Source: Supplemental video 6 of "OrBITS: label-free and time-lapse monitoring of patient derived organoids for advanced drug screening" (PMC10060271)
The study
The authors develop OrBITS, image-analysis software that uses a convolutional neural network to find and outline organoids or spheroids in brightfield images, and test it for following growth and drug response in several culture formats.

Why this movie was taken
It is an example from a Gri3D-96 well plate, a format with hydrogel-based microcavities. The matching figure legend says the objects are cancer cell line spheroids; the line is not named, and no drug treatment is mentioned. Images were taken every 4 h with a 4x objective. The frames show the same field three times side by side: unmarked (left) and with two coloured overlays (middle and right). The colours are software masks, not fluorescence. In the matching figure, different colours mean connected objects were segmented individually and the same colour means they were treated as one object; how this applies to each overlay here is not stated. No clock or scale bar is visible in the frames supplied.

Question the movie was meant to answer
What does the software mark in brightfield images of this plate, inside and outside the microcavities, and how do the spheroids and their masks change over time, if at all?

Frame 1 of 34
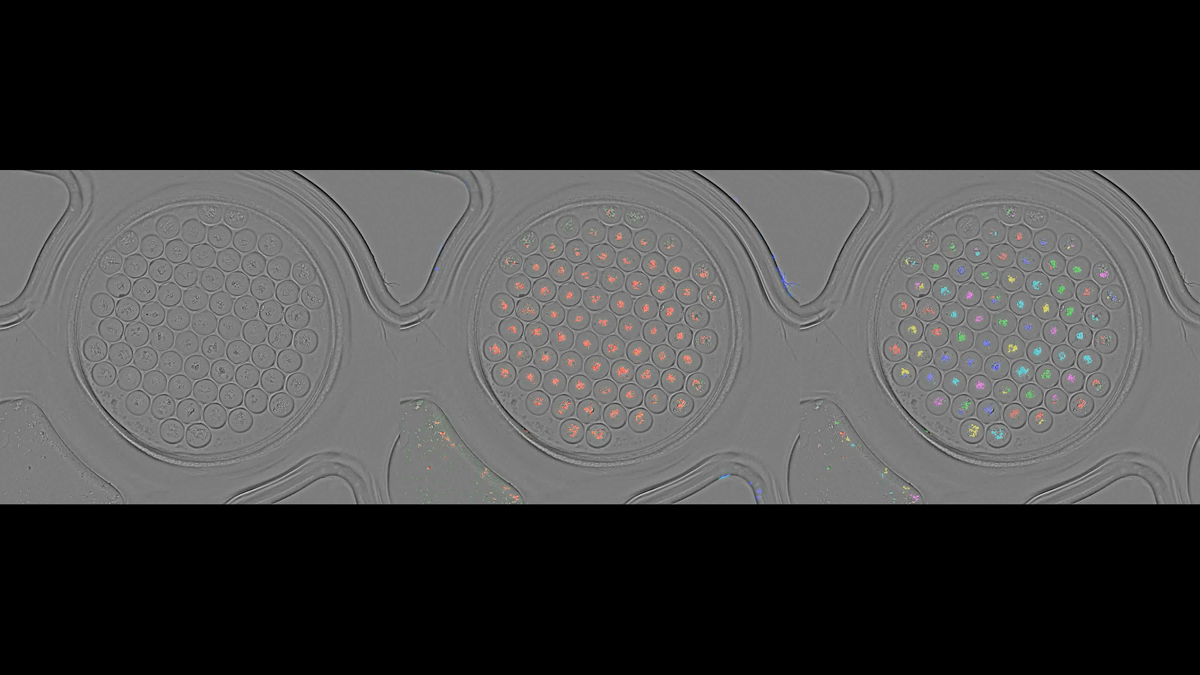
Cancer cells sit in hydrogel microcavities packed across the floor of one well, seen by the refractive contrast of brightfield. In this kind of culture, cells generally sink to the bottom of each cavity, find little to grip on the hydrogel, and bind one another instead. Cadherins usually make these contacts and actomyosin tension then rounds the aggregate into a spheroid, which may enlarge by division. Each image is shown for two frames, so the 34 frames hold 17 images; at one image every 4 h they span about 64 h, enough to follow aggregation and early growth, and to test whether the software recognises cells at each stage.

The cells now look newly gathered rather than compacted: most cavities hold a small, ragged cluster near the centre, with gaps and stray cells around it, and no smooth spheroid border. Several cavities along the well's edge hold more scattered cells, perhaps because seeding or settling was uneven there. The masks follow these loose clusters, often in fragments. Outside the cavities both overlays mark speckled material in the neighbouring compartment, probably stray cells or debris. Only one overlay marks longer stretches of plastic edge, and it gives them a different mask class from the cell clusters, so the software may be setting them apart rather than mistaking them for cells. Some small particles on the flat rim beside the cavities remain largely unmarked. Viability cannot be judged from this frame.

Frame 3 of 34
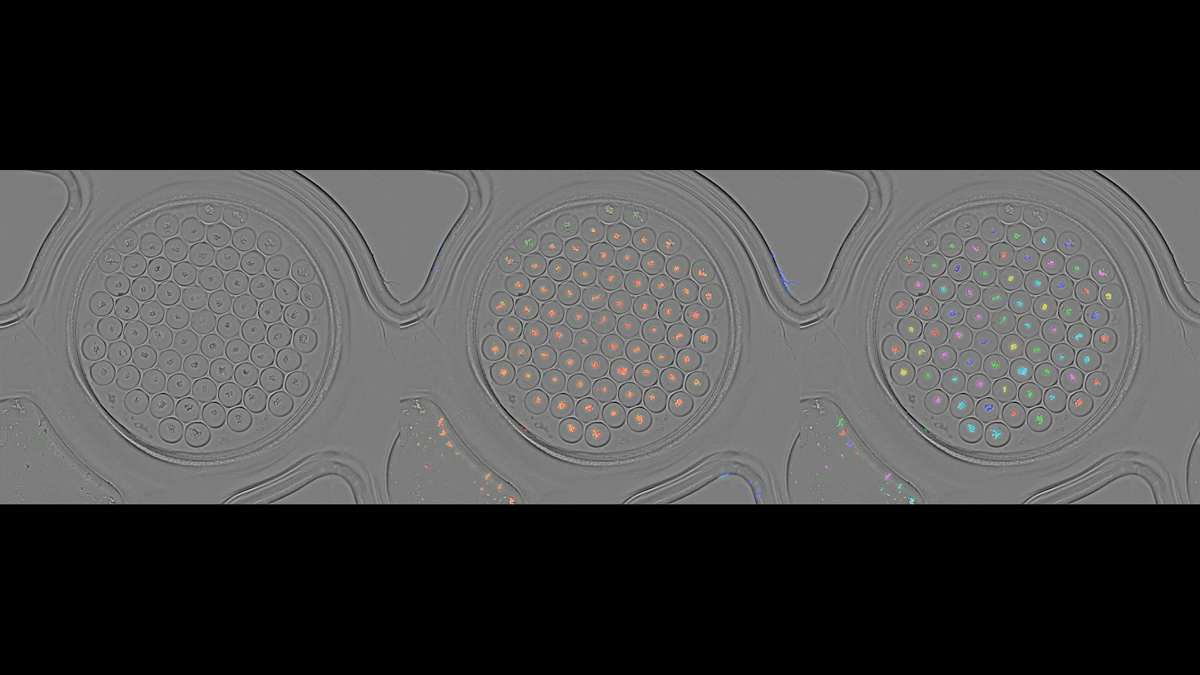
Over these 4 h, the cancer cells pull together. In most cavities the ragged cluster has drawn into a smaller, denser clump, the masked area in the central cavities falling by about 30%, and many of the stray cells around it are gone from the cavity floor, probably gathered in. The crowded cavities at the well's edge condense too, though some still hold loose cells. Cadherin adhesion and actomyosin contraction probably close the gaps between cells, helped by cells sliding down the curved hydrogel. In other cell lines, blocking E-cadherin or actin assembly prevents or impairs this step (PMC6361217). The smaller mask area therefore most likely reflects compaction rather than cell loss, although some death or the accompanying sharper focus could contribute.

The aggregates are not yet round: several are elongated or lobed, as if subclusters are still joining, and one near the lower centre stays larger, probably because it received more cells. In the neighbouring compartment, the masked speckles also become fewer, larger clumps along its border, which favours cells over inert debris. The marks on plastic edges persist largely unchanged, so they do not follow what the cells do.

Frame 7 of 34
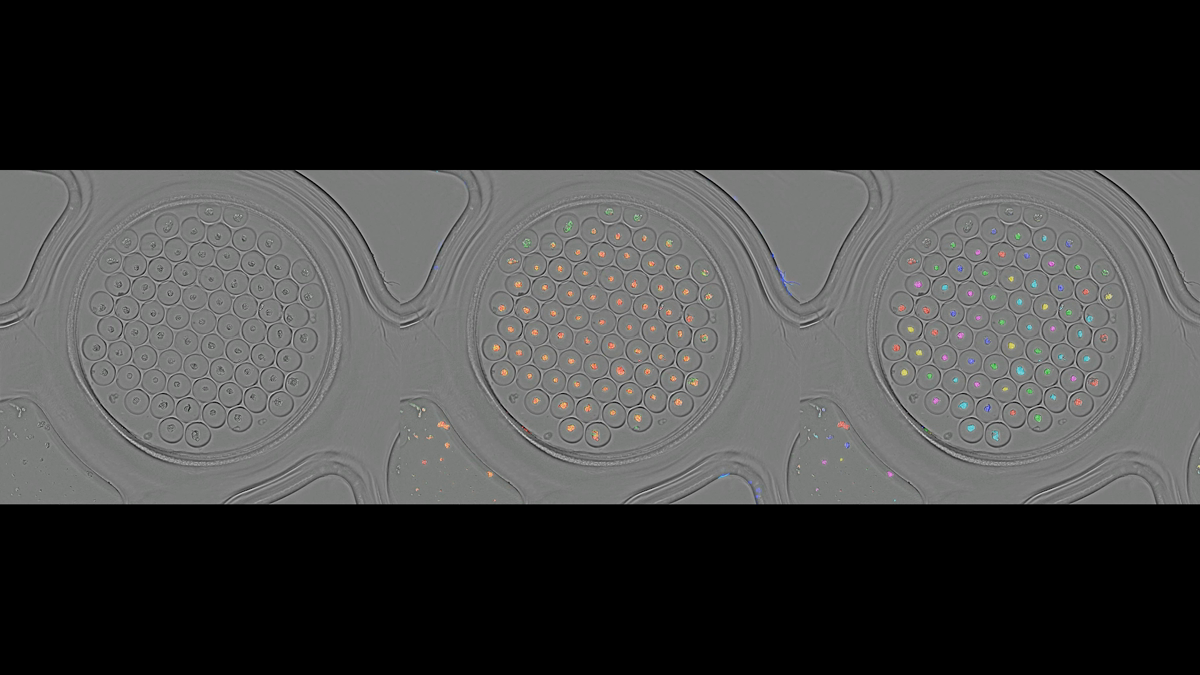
Over these 8 h, the cancer cells finish most of their rounding. The elongated or lobed clusters in the central cavities draw into compact, near-round aggregates, mostly within the first 4 h, and then change little, which supports the idea of joining subclusters. Contraction has probably reached a balance with the resistance of tightly packed cells. The aggregates do not measurably enlarge, so any division is too slow, or too offset by tightening or death, to show yet. The one that started largest stays largest, so early cell number still sets size.

Cavities at the well's edge lag: several keep loose cells around a core, and in one at the side the aggregate shifts to the wall and looks looser than before, perhaps from late-arriving, poorly adherent or dying cells. The masks now form one compact patch in most central cavities but stay broken over these looser groups. In the neighbouring compartment, cells leave most of the border and form fewer, larger clumps, by merging or drifting out of view. Marks on the plastic persist.

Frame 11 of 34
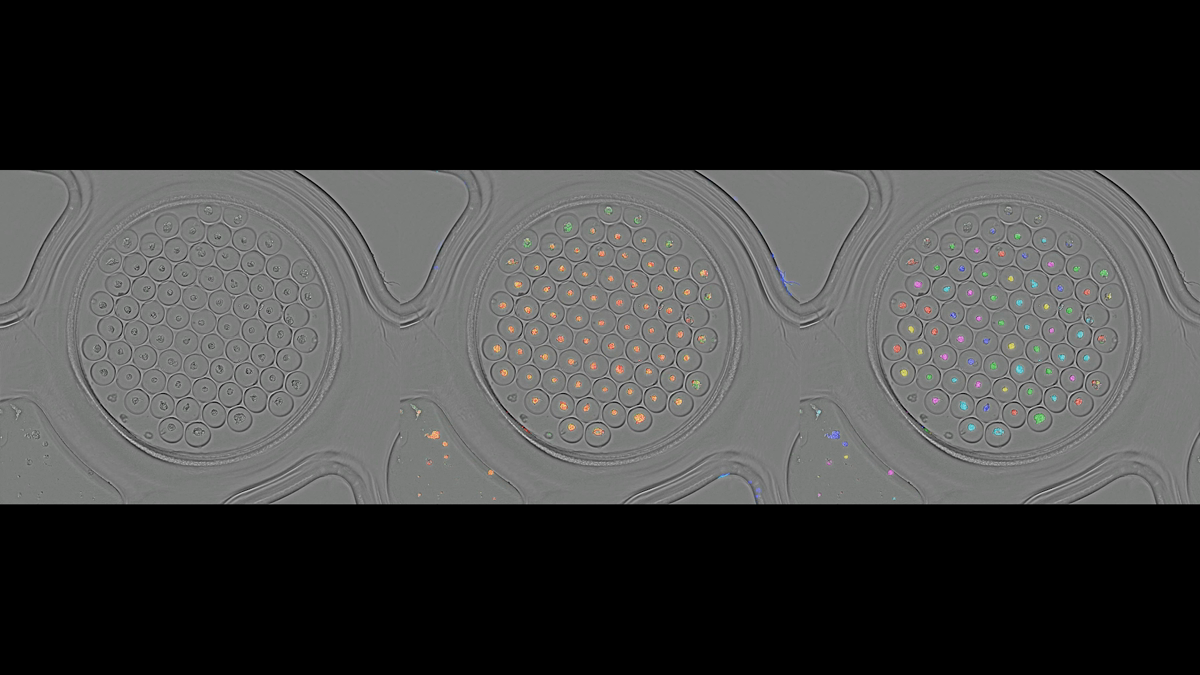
The cancer cells now mostly hold their aggregates steady. In the central cavities the masks enlarge only slightly over 8 h, by about 6% in the typical cavity, which could be early growth but is close to the scatter between cavities.

The obvious change comes from joining. In one cavity at the lower edge, a core and a separate cell group become a single aggregate within 4 h, and the masked area roughly doubles. A clump on the flat rim beside it disappears over the same period and may have fallen in, so this enlargement probably reflects recruitment rather than division. Small unmasked clumps also appear beside a few spheroids and on the rim, showing that loose material still moves. In the neighbouring compartment, scattered pieces gather into one larger clump. The loose side cavity stays dark and ragged and loses over half of its mask, possibly with dying cells.

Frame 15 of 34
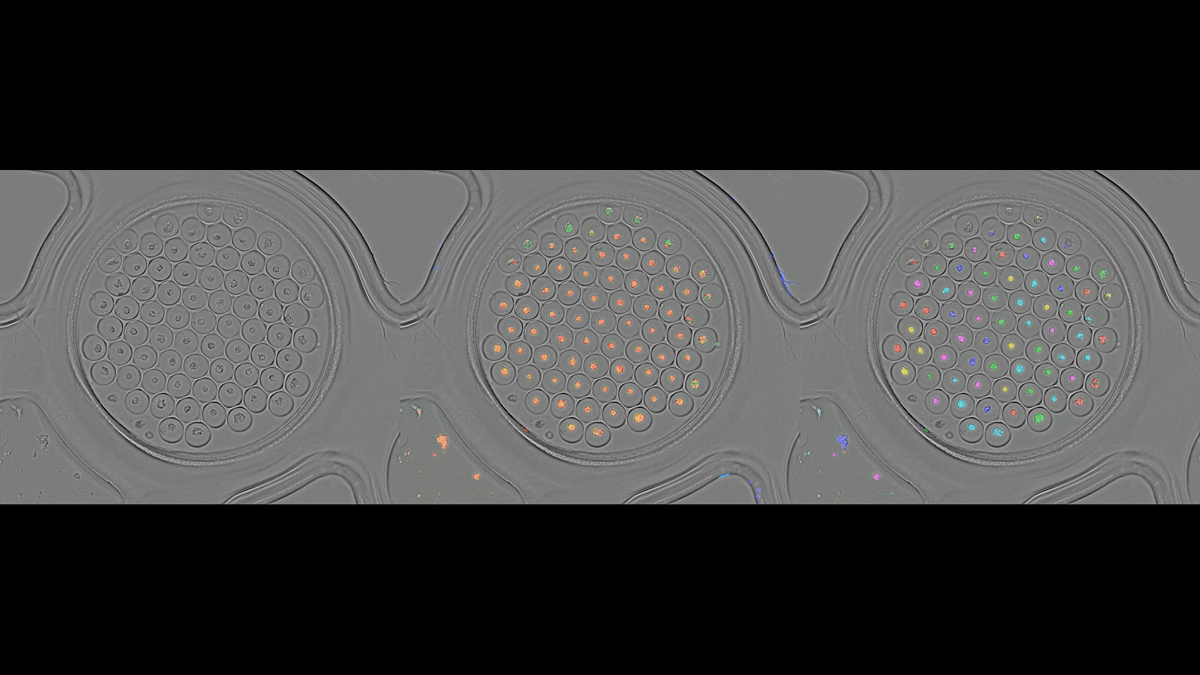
The cancer cell aggregates gain by joining and, more slowly, by enlarging. Over these 8 h the masked area rises in 40 of 44 central cavities, by about 8% in the typical one, as expected if compaction has ended and division now outpaces loss; swelling, or a mask that fits better as contrast rises, could contribute. One central aggregate takes up a neighbouring piece and becomes elongated. In a lower-edge cavity, a small satellite clump lies against the wall and grows faint by the end. The spheroid beside it does not enlarge, so the satellite was probably not absorbed.

Joining is clearest in the neighbouring compartment. The largest clump takes in one nearby piece within 4 h and apparently a second by 8 h, and its mask becomes a single, elongated patch. It has not rounded, perhaps because the contacts are recent. Another clump drifts steadily away from the compartment border, so these cells seem weakly anchored and probably meet through drift or medium movement, then stick.

On the flat rim, one clump moves toward another without yet joining it. Both remain largely unmasked, so the software misses some probable cell material. At the side of the well, a small clump now lies just outside a cavity and is marked by one overlay, suggesting that loose material can leave the cavities too. Most loose edge groups remain uncompacted.

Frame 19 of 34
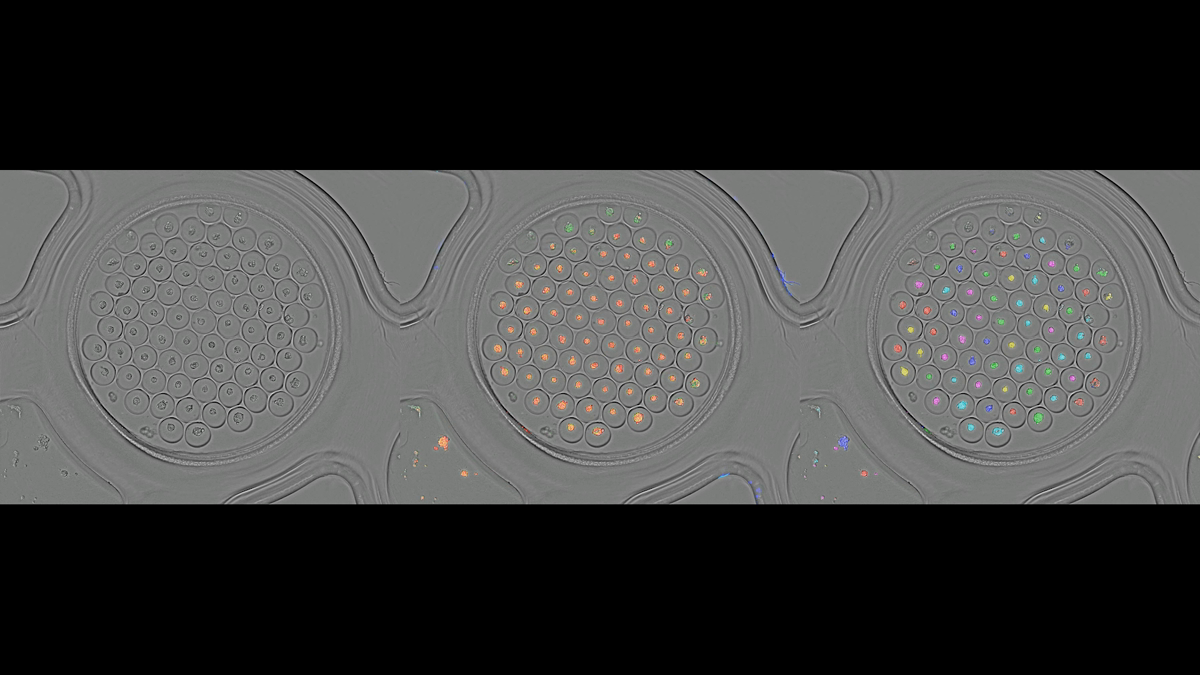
The cancer cells on the flat rim start to join: the two clumps that were closing in on each other touch within 4 h and stay together at 8 h. The pair keeps distinct lobes, so adhesion probably holds them but the cells have not yet remodelled into one sphere. The satellite in the nearby cavity disappears as a faint patch appears just outside that cavity's wall, then reaches the pair. It may be the same material leaving the cavity, which would make it recruitment to the rim rather than to the spheroid. The software still leaves the pair largely unmasked.

In the neighbouring compartment, the largest clump draws in from its elongated outline, probably as its recent contacts tighten. The drifting clump keeps moving away from the border, again suggesting weak anchorage.

One loose group in an upper edge cavity shifts toward the wall and fades, and its mask nearly disappears. Cell death, dispersal or movement out of focus could explain this. In contrast, the clump outside the side cavity loses its mask yet remains visible, so mask loss alone does not show cell loss. Central spheroids show no clear enlargement over this interval.

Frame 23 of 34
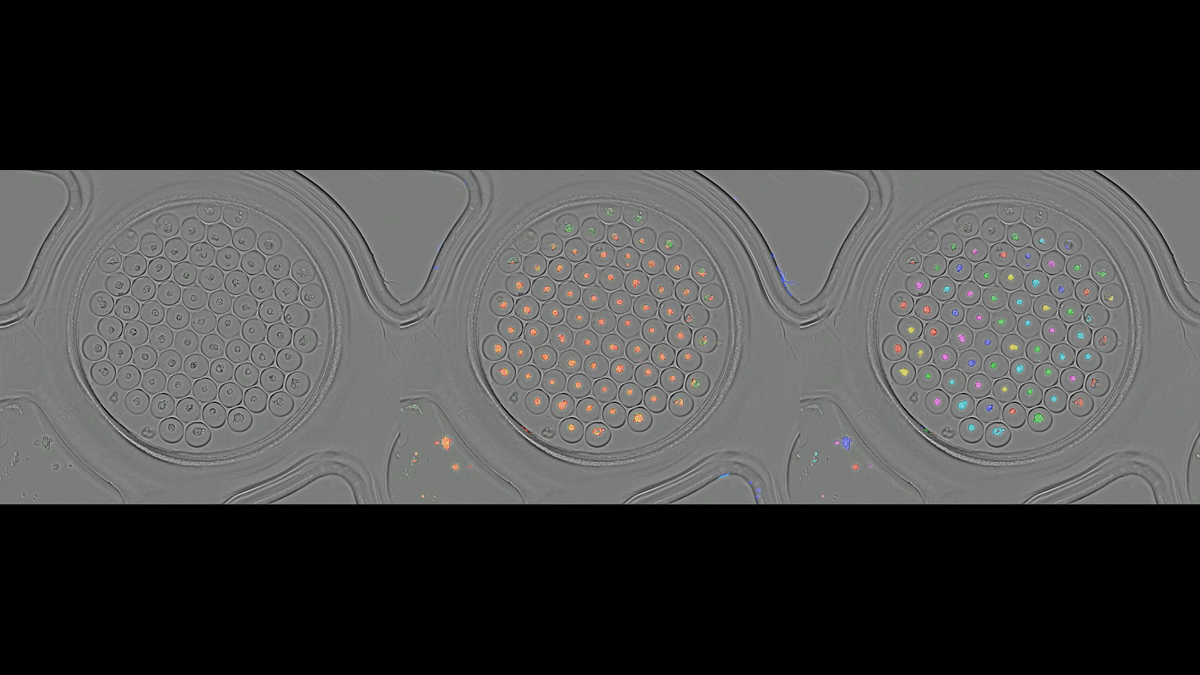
The cancer cells on the flat rim move from touching toward merging: over these 8 h, the lobed pair draws into a shorter, rounder outline with a small knob, although it still shows internal texture. Adhesion probably spreads along the contact while cortical tension rounds the joint aggregate, a slower process than the first touch. It remains largely unmasked. A second rim clump instead separates into two lobes, perhaps through loosening, unequal growth or rotation.

In the neighbouring compartment, the drifting clump keeps its small companion close while both move farther from the border, so they may be loosely linked or carried by the same medium movement. Their distance to the largest clump shrinks from about one and a half cavity widths to one, but they have not joined.

Within the central cavities, one elongated aggregate rounds up, while a spheroid that had been round becomes two-lobed with no clump seen arriving. It may be budding, loosening or turning an elongated side to view. A speck that lay at another cavity's wall moves in toward the spheroid and is now masked. Masks enlarge slightly overall, by about 4%, so slow net growth probably continues. The faded upper-edge group does not recover, and other edge groups stay loose, suggesting poor adhesion or viability.

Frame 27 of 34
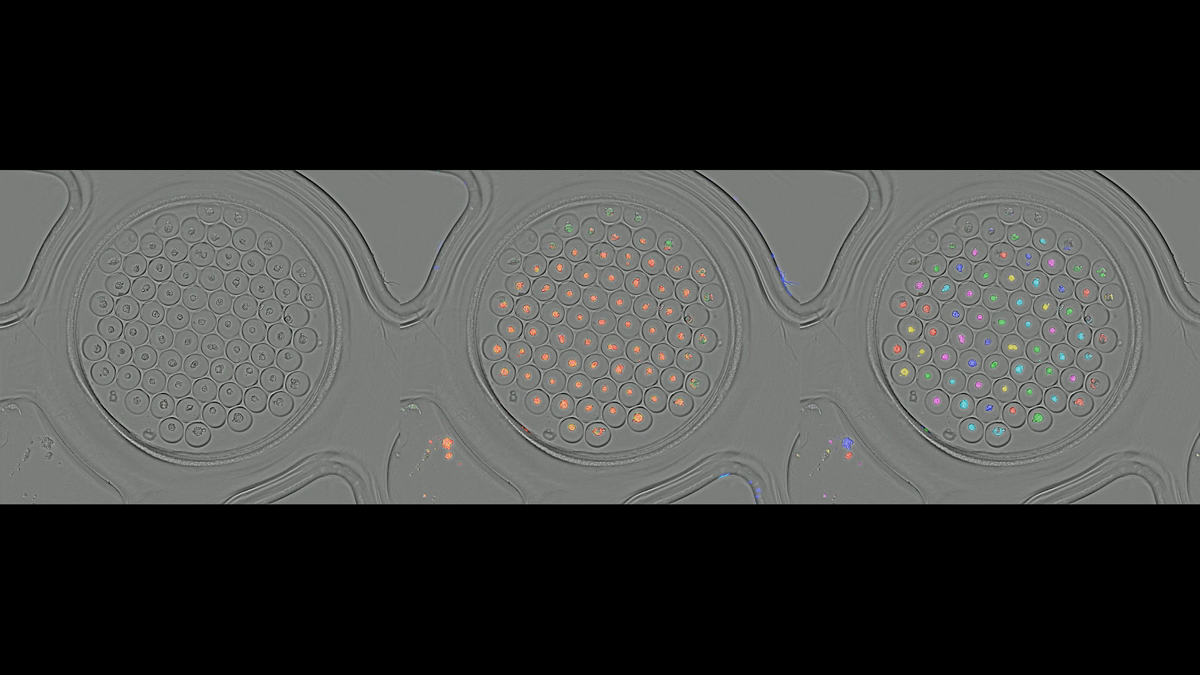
The cancer cells in the neighbouring compartment continue to gather. The drifting clump closes most of its gap to the largest clump within 4 h, then more slowly, and ends almost touching, with its small companion still trailing. Their masks stay separate, so fusion is not shown. Loose pieces on the opposite side also shift inward, some strung in a line that points toward the large clump. This convergence argues against uniform medium drift; settling toward a low point or pulling through fine cell links could explain it.

On the flat rim, the pair stays drawn into one broad body with a small knob, so most of its merging has lasted. The second rim clump keeps two clear lobes.

In one central cavity the separate speck moves closer to its spheroid, and in another an unmasked satellite closes on the spheroid beside it, so loose pieces are gathered within cavities too, perhaps by the sloping floor. Central masks enlarge by about 4%, in line with slow net growth, and the spheroid that became two-lobed stays so. Some edge groups look more ragged with broken masks, and one at the upper side nearly loses its mask while material remains visible. Poor cohesion or death may contribute, but lower contrast could also explain it.

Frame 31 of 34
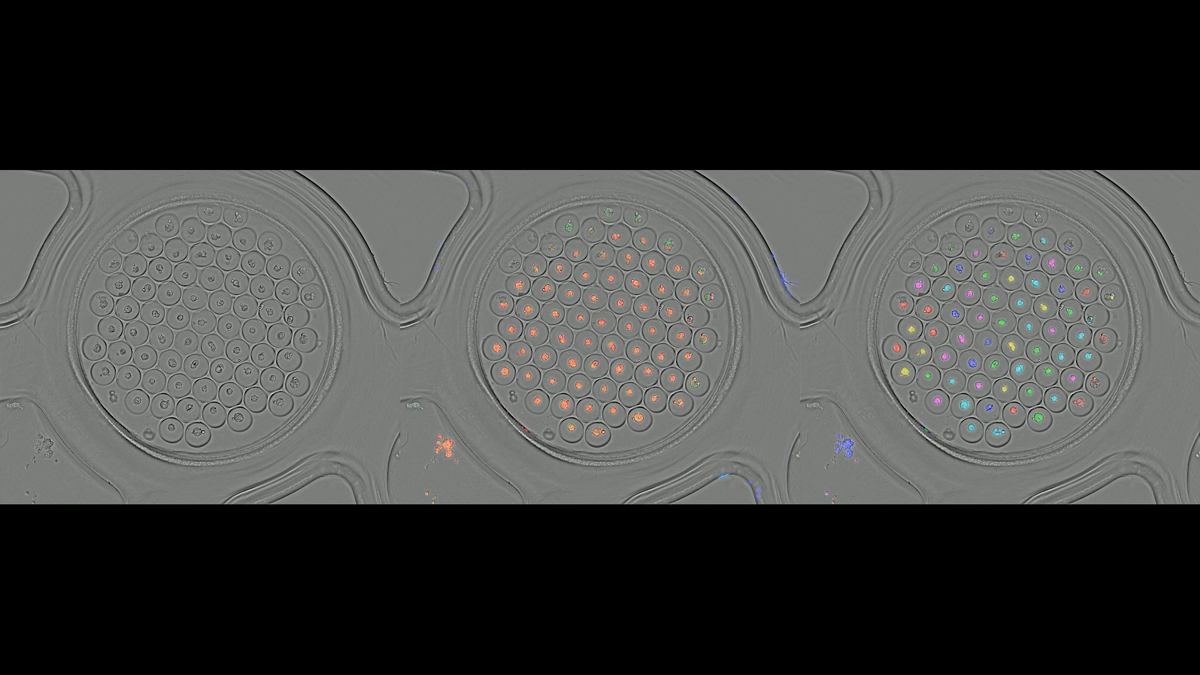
The cancer cells in the neighbouring compartment now gather into one branched cluster. The drifting clump meets the largest clump within 4 h, and by 8 h the loose pieces on the opposite side have closed most of their remaining gap. The first contact probably depends on adhesion, but the lobes stay distinct, so the cells have joined without yet remodelling into a sphere. Because pieces approach from different sides, a shared pull through fine cell links or settling toward a low point remains more likely than uniform drift. In Matrigel cultures of melanoma cells, contracting cell bridges pull small aggregates into larger ones (PMC5338862), but no links can be resolved here. The small companion still trails behind.

In one overlay, these pieces now share one colour although gaps remain between some, so the software may group close neighbours. The same few colours also recur in separate cavities, so shared colour alone does not prove fusion.

Within one central cavity, the unmasked satellite meets its spheroid within 4 h and the two become one irregular aggregate. In another, the separate speck comes almost into contact. The rim pair stays a broad body with a knob. Central masks enlarge by only about 3% in 8 h, so joining still makes the larger local changes. Loose edge groups do not compact.

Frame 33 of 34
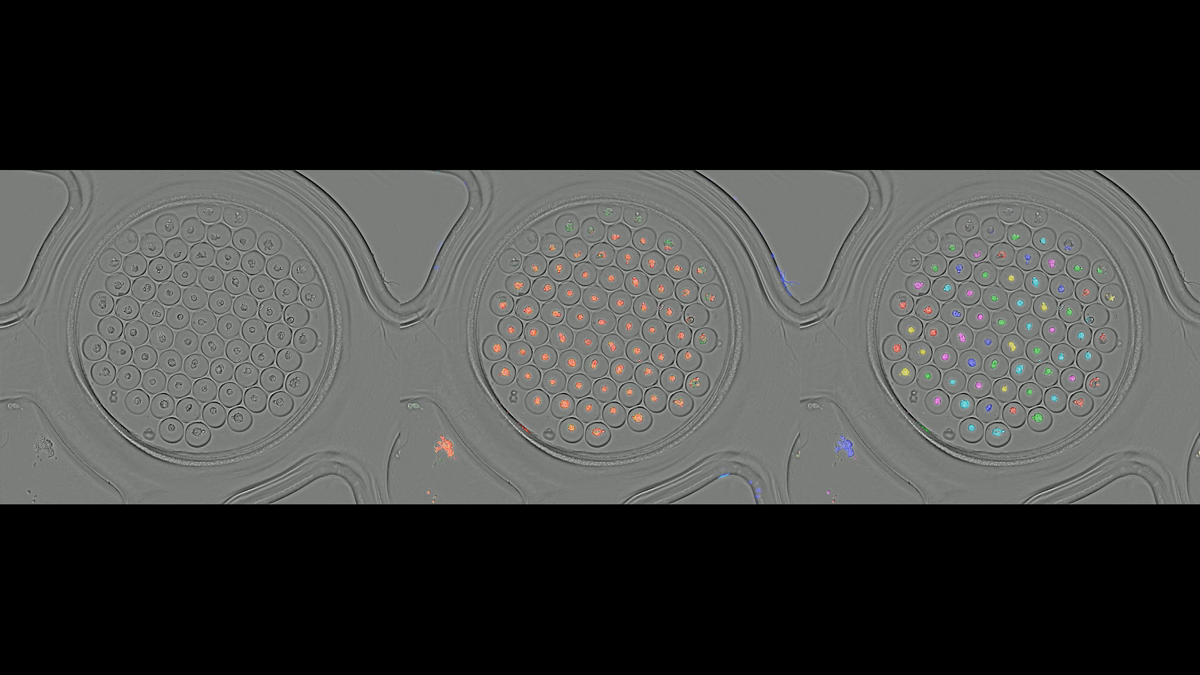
The cancer cells reach about 64 h with their aggregates in place but still slowly enlarging. Over these 4 h, the masked area rises in 33 of 44 central cavities, by about 4% in the typical one, too small to see by eye. Division outpacing loss would explain it, although swelling, flattening or a shape change could also raise the projected area. A few aggregates shift shape or orientation, and one near the upper edge looks more lobed, which could be rotation, recent joining or loosening. Two-lobed spheroids stay two-lobed, so contact does not guarantee quick rounding. The separate speck now lies against its spheroid and shares one mask with it, although it still shows as a distinct lobe.

In the neighbouring compartment, the branched cluster draws in slightly and its outlying pieces sit closer, probably because adhesion and contraction are tightening recent contacts. It is still not a sphere. Edge groups stay loose with broken masks, and the dark side group is still mostly unmasked. The rim pair also remains largely unmasked, so the software still misses some probable cell material.

